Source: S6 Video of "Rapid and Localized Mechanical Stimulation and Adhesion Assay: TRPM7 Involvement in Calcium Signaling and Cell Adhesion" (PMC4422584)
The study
The authors built a device that briefly vibrates a soft gel next to a cultured human umbilical vein endothelial cell (HUVEC). They test how attachment to the gel and the ion channel TRPM7 relate to calcium signalling after this stimulus.

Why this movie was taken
It is the example for the "No Fn" condition, a polyacrylamide gel with neither Sulfo-SANPAH crosslinker nor fibronectin, one of three gel treatments compared. The cell expresses a Cameleon FRET calcium biosensor (ECFP/YPet). Colour shows the YPet/ECFP emission ratio, which rises with intracellular calcium; no colour key is shown. A glass probe, placed about 6 µm from the cell edge, vibrates the gel and is then lifted. The movie covers times before and after stimulation; the stimulation frame and probe side are not marked. In general, images were taken every 30 s before and as often as every 5 s after; no clock is printed. Scale bar 25 µm.

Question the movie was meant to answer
Does the calcium signal in a cell on an uncoated gel change after mechanical stimulation, and if so where and how much?

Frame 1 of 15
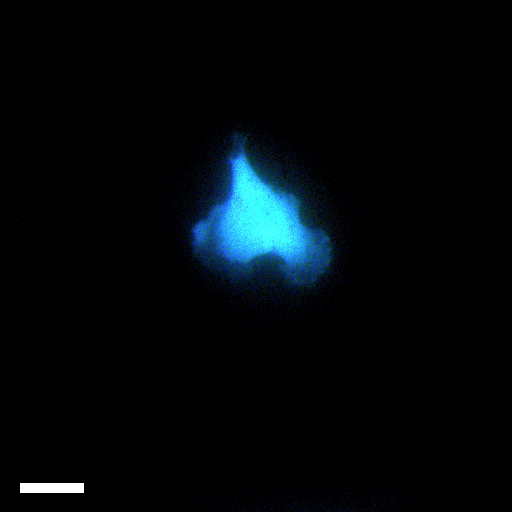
This is a single human endothelial cell, a type that lines blood vessels and turns mechanical force into chemical signals. Normally, integrins tie its actin cytoskeleton to matrix such as fibronectin, so substrate strain can reach the membrane and its channels. A resting cell keeps cytosolic calcium near 100 nM with pumps; opening TRPM7 or other channels, or releasing ER stores, raises it within seconds. Cameleon reports this because calcium-bound calmodulin folds onto its partner peptide, bringing ECFP and YPet together and raising the YPet/ECFP ratio.

Here the gel has neither crosslinker nor fibronectin, so the test is whether vibration still triggers calcium when specific anchorage is poor. The cell has nevertheless spread to roughly 55–60 µm, with a tapered process at one end and thin, ruffle-edged lamellae at the other, flanking a concave margin. It therefore has some hold, probably through adsorbed serum proteins or matrix it secreted itself.

The ratio is fairly even across the cell body, with no local hotspot or wave, which fits a resting baseline before stimulation. The dimmer lamellae probably reflect thin cytoplasm holding less sensor, so their noisier ratio is weak evidence for lower calcium there. Without a key, the absolute level is unknown.

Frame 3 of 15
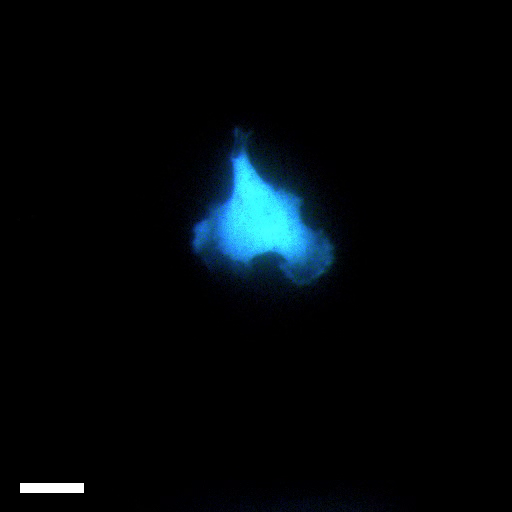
The cell holds calcium steady while its actin-driven edges keep remodelling. The YPet/ECFP ratio in the cell body looks the same across all three frames, with no hotspot or spreading wave, so there is no sign of channel opening or store release large enough to detect by eye. If these are pre-stimulus images, this is a stable baseline; if the vibration has already occurred, the cell has not visibly answered it.

The thin edges do change: the tapered process pushes out its frayed tip by 2–2.5 µm, a small projection on the flank beside the broad lamella lengthens by about 1 µm, and that lamella gains a sharper, slightly advanced rim. Actin polymerisation against the membrane probably drives this, although a slight focus shift could add to the sharpness. At the usual 30 s pre-stimulus interval, about 2 µm per minute at the tip is plausible for protrusion. It shows that calcium-quiet cytoplasm still supports local motility, and that poor anchorage has not immobilised the cell.

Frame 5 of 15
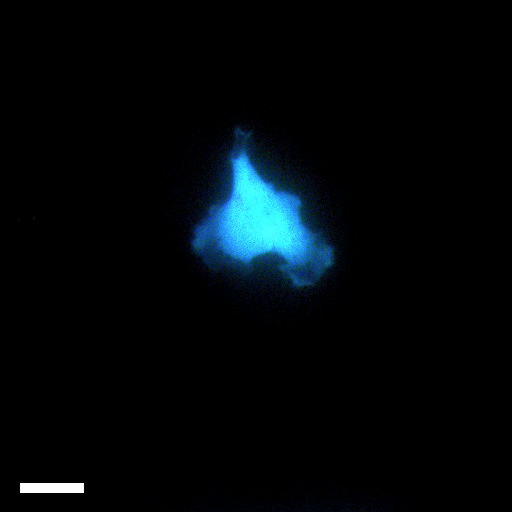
The cell still keeps its calcium at baseline while the broad lamella reorganises its rim. The YPet/ECFP ratio across the body and the base of the tapered process matches the earlier frames, and no front or hotspot appears. Either the vibration has not yet come, or it has opened too few channels to outpace the pumps in a way visible by eye.

The lamella's smooth, rounded outer edge becomes angular and pulls in slightly between two corners, and its rim stands out from a dimmer interior. This looks like ruffling: parts of the edge that grip poorly probably fold up or slip back with retrograde actin flow, while better-held corners stay put. The thicker folds would hold more sensor, so their brightness need not mean local calcium entry. The flank projection fills out into a blunt lobe, but the body and concave margin stay in place, so the cell is reshaping its edges without migrating or detaching.

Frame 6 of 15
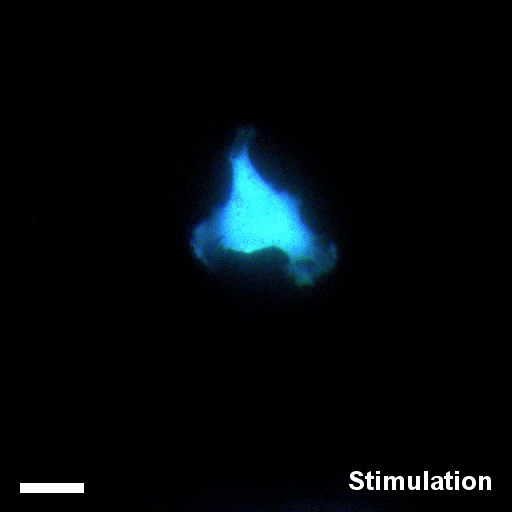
The cell now receives the mechanical stimulus, as the on-screen label shows, so the earlier frames were its resting baseline. Its YPet/ECFP ratio shifts up slightly and on one side: along the concave margin and over the tip of the broad lamella. The body barely changes and the far third, toward the tapered process, does not rise. In this group's earlier assay, strain was largest beside the probe and negligible at the far edge [PMC3203865], so this is where channels would open first if the probe sits by the concave margin, which is likely but not shown. The shift is tiny: in this study's example cells on fibronectin-coated gels, the corresponding third changes over ten times more on the display scale, although each display may be scaled differently. A small local calcium entry is possible. The lower-ratio fringe on the far edges suggests movement between the two emission channels as well; a uniform offset explains only part of the near-side shift, but vibrating gel would move that side most.

The concavity has widened, and thick cytoplasm along it has withdrawn by 2–3.5 µm. Weakly held membrane probably slipped and was pulled in by actomyosin tension. In the earlier assay imaging paused while the probe was placed [PMC3203865], so this may have happened before the vibration. The outer lamellae and far body stay put, so the cell has not detached.

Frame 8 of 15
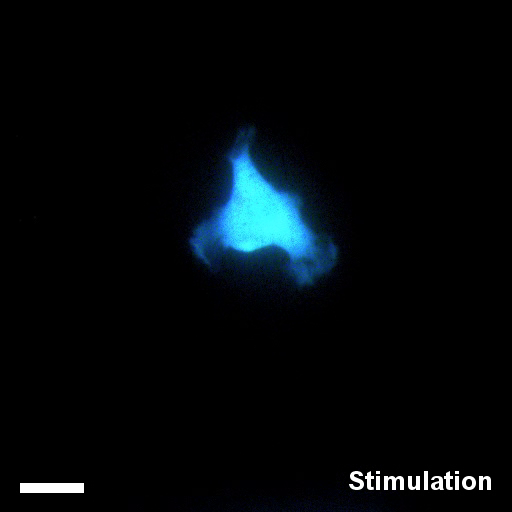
The cell shows no sustained calcium rise while the stimulation label stays on. The slight near-side shift lasts a single image: by the next one the YPet/ECFP ratio along the concave margin and broad lamella is back near its pre-stimulus level and stays there, and no wave crosses the body. In this study's example cells on fibronectin-coated gels, the near side is still strongly raised in the second labelled image. A one-image shift here therefore means either a small calcium entry that diffusion and pumps cleared at once, or a moment of movement between the two emission channels. A brief transient could also have fallen between images.

The concave margin keeps its withdrawn shape, and part of it rounds into a smooth, brighter bulge. Cortical tension is probably gathering cytoplasm there into a thicker rim holding more sensor; a small local calcium rise is possible, but brightness alone cannot show it. The process and both lamellae hold their positions, so the cell remains attached. Poor coupling to the uncoated gel could explain the muted response, but this movie alone cannot establish that.

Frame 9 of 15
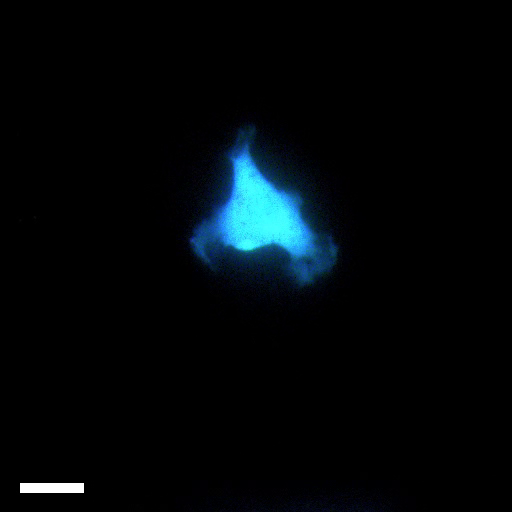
With the stimulation label gone, the cell is probably in its post-stimulus period, and it still shows no calcium wave or clear whole-cell rise. The YPet/ECFP ratio across the body and tapered process stays close to its level under stimulation, so there is no sign of a large delayed store release or sustained channel entry.

The exception is a thin, slightly higher-ratio fringe on the bulge of the concave margin. Faint lower-ratio rims lie on the opposite flanks, and a small offset between the two emission channels would produce both. It is therefore weak evidence for a restricted calcium microdomain.

The bulge itself becomes brighter and more distinct, so more cytoplasm and sensor are probably gathered in it, and the margin draws in by less than 1 µm as the cortex keeps its tension. The process and both lamellae keep their footing, so ending the stimulus neither detaches the cell nor triggers visible respreading.

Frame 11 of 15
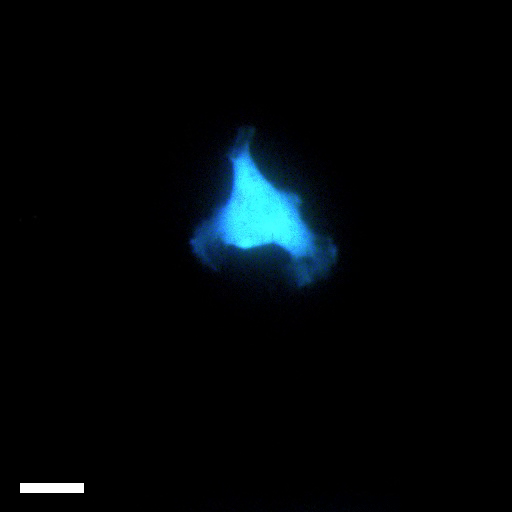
The cell still holds cytosolic calcium near its earlier level, and the one possible local signal fades. The thin higher-ratio fringe on the bulge of the concave margin persists into the next image and then disappears, and no rise spreads into the body or tapered process. Free calcium diffuses and is buffered and pumped away quickly, so a patch lasting across images would need continuing entry or release. The fringe follows the margin's brightness edge, which fits better with a thick membrane fold slightly mismatched between the two emission channels, although a brief microdomain remains possible.

The bulge outlasts the fringe: its outline flattens into a shallow point, but a bright patch of thick cytoplasm stays in the same place, so the fold is being reshaped by cortical tension rather than lost. The process and both lamellae keep their positions, and the flank lobe keeps a blunt, slightly crisper outline. The cell therefore stays attached and keeps adjusting its edge, without a delayed whole-cell calcium response so far.

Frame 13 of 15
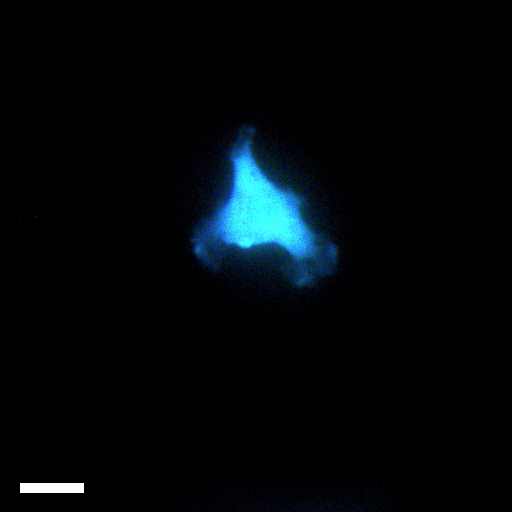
The cell still shows no delayed calcium response. The YPet/ECFP ratio stays even from the tapered process to the concave margin, and no front spreads from any edge. The image is grainier, but the grain recurs every third image from the start, so it does not point to sensor bleaching; it could hide a small ratio shift but not a strong whole-cell rise.

The cell's edges keep working. The bulge on the concave margin tightens from a shallow point into a small, bright knob about 5 µm across. A faint higher-ratio tint beside it appears briefly and then fades, as flicker would, so it is poor evidence for a calcium microdomain. The cortex is probably still pinching a thick fold there.

Both lamellae keep their outer footprint but gather brighter patches at their outer rims, probably small ruffles where membrane and cytoplasm pile up. The flank lobe becomes less distinct without drawing in, so a slight focus change explains it better than retraction. Edge remodelling therefore continues without a visible calcium signal.

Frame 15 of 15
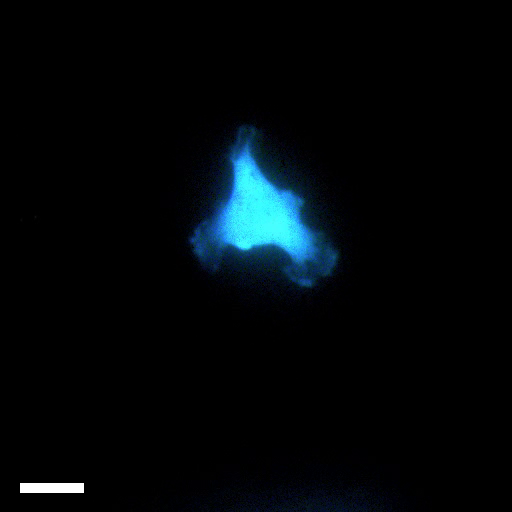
The cell ends the movie with calcium still near its starting level: the YPet/ECFP ratio stays even through the body and process, and no late wave appears. For this cell, the answer to the movie's question is no visible whole-cell response and no reliable local one, only the slight one-image shift on the concave side at stimulation. The nearly saturated display could hide a small rise, and a brief transient could have fallen between images. This study's example cells on coated gels rise strongly on one side, so weak force transfer from the uncoated gel to channels such as TRPM7 is a plausible reason, but single examples cannot prove it.

The edges remain active. One lamella loses its bright rim patch and shows a finely notched border, while the opposite lamella concentrates its brightness into a curved fold at its outer corner, probably as ruffles disperse and re-form. The flank lobe reappears by the next image and then sharpens into an angular outline, which fits defocus rather than retraction. The marginal knob broadens slightly without a distinct ratio change, and the concave margin creeps back outward by less than 1 µm.

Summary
Endothelial cells can turn substrate strain into calcium signals when force passes through integrins and actin to channels such as TRPM7, or when it triggers store release. In an earlier version of this assay, HUVEC responses needed external calcium, and whole-cell responses also needed store release and actomyosin [PMC3203865]. Cameleon reports a rise as a higher YPet/ECFP ratio. This HUVEC sits on a gel without crosslinker or fibronectin, yet stays spread, so it must have some hold, possibly through adsorbed or secreted matrix.

In frames 1–5 (about 2 min if images were 30 s apart), the ratio is steady while the process tip advances and the lamellae ruffle. The stimulation label shows in frames 6–8. In frame 6 the ratio shifts up slightly along the concave margin and broad lamella, and it is back near baseline in frame 7. The concave margin has withdrawn by 2–3.5 µm. From frame 9, with the label gone, no wave or sustained rise follows. A bright bulge at that margin lasts from frame 8 to the end and tightens into a knob. The lamellae keep their outer footing and keep ruffling to frame 15. The later intervals are unknown, so I cannot time them in seconds.

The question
Partly answered. This cell shows no clear or lasting calcium change after stimulation: the body's ratio looks alike in frames 1 and 5 (before), 8 (labelled stimulation) and 11 and 15 (after), and no front spreads from any edge. At most, frame 6 shows a slight one-image shift in the third of the cell by the concave margin, with no rise in the far third. It could be a small local calcium entry, or movement between the two emission channels. The fringe on the bulge in frames 9–10 is weaker evidence still. In this study's single high- and low-fibronectin examples, the corresponding third shifts over ten times more on the display scale and stays strongly raised for at least two images.

"How much" cannot be answered in calcium units: there is no colour key, displays may be scaled differently, this one is nearly saturated, and a brief transient could fall between images. One cell per condition cannot show that poor attachment or TRPM7 is the reason.

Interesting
1. The concave margin has withdrawn by frame 6, draws in slightly further by frame 13 and regains less than 1 µm by frame 15, without a sustained calcium rise. Weak adhesions may have slipped, or calcium-independent Rho/ROCK contraction may have pulled the edge in. The withdrawal is clear, but whether vibration caused it is uncertain: edges were already moving, and in the earlier assay imaging paused while the probe was placed [PMC3203865]. Sham probe placement, ROCK inhibition and gel-bead tracking would test this.

2. The marginal bulge stays in one place from frame 8 to frame 15, flattening a little and then tightening into a knob. It may be a cortical fold or a small bleb. I am confident that it persists and unsure of the cause. Membrane and F-actin markers, with blebbistatin, could separate these.

3. The lamellae keep their outer footprint while their rims ruffle, despite the uncoated gel. They may hold on through adsorbed serum or secreted matrix. Lasting attachment is clear, its basis a guess. Fibronectin staining, paxillin imaging, serum-free plating and integrin-blocking antibodies would test it.

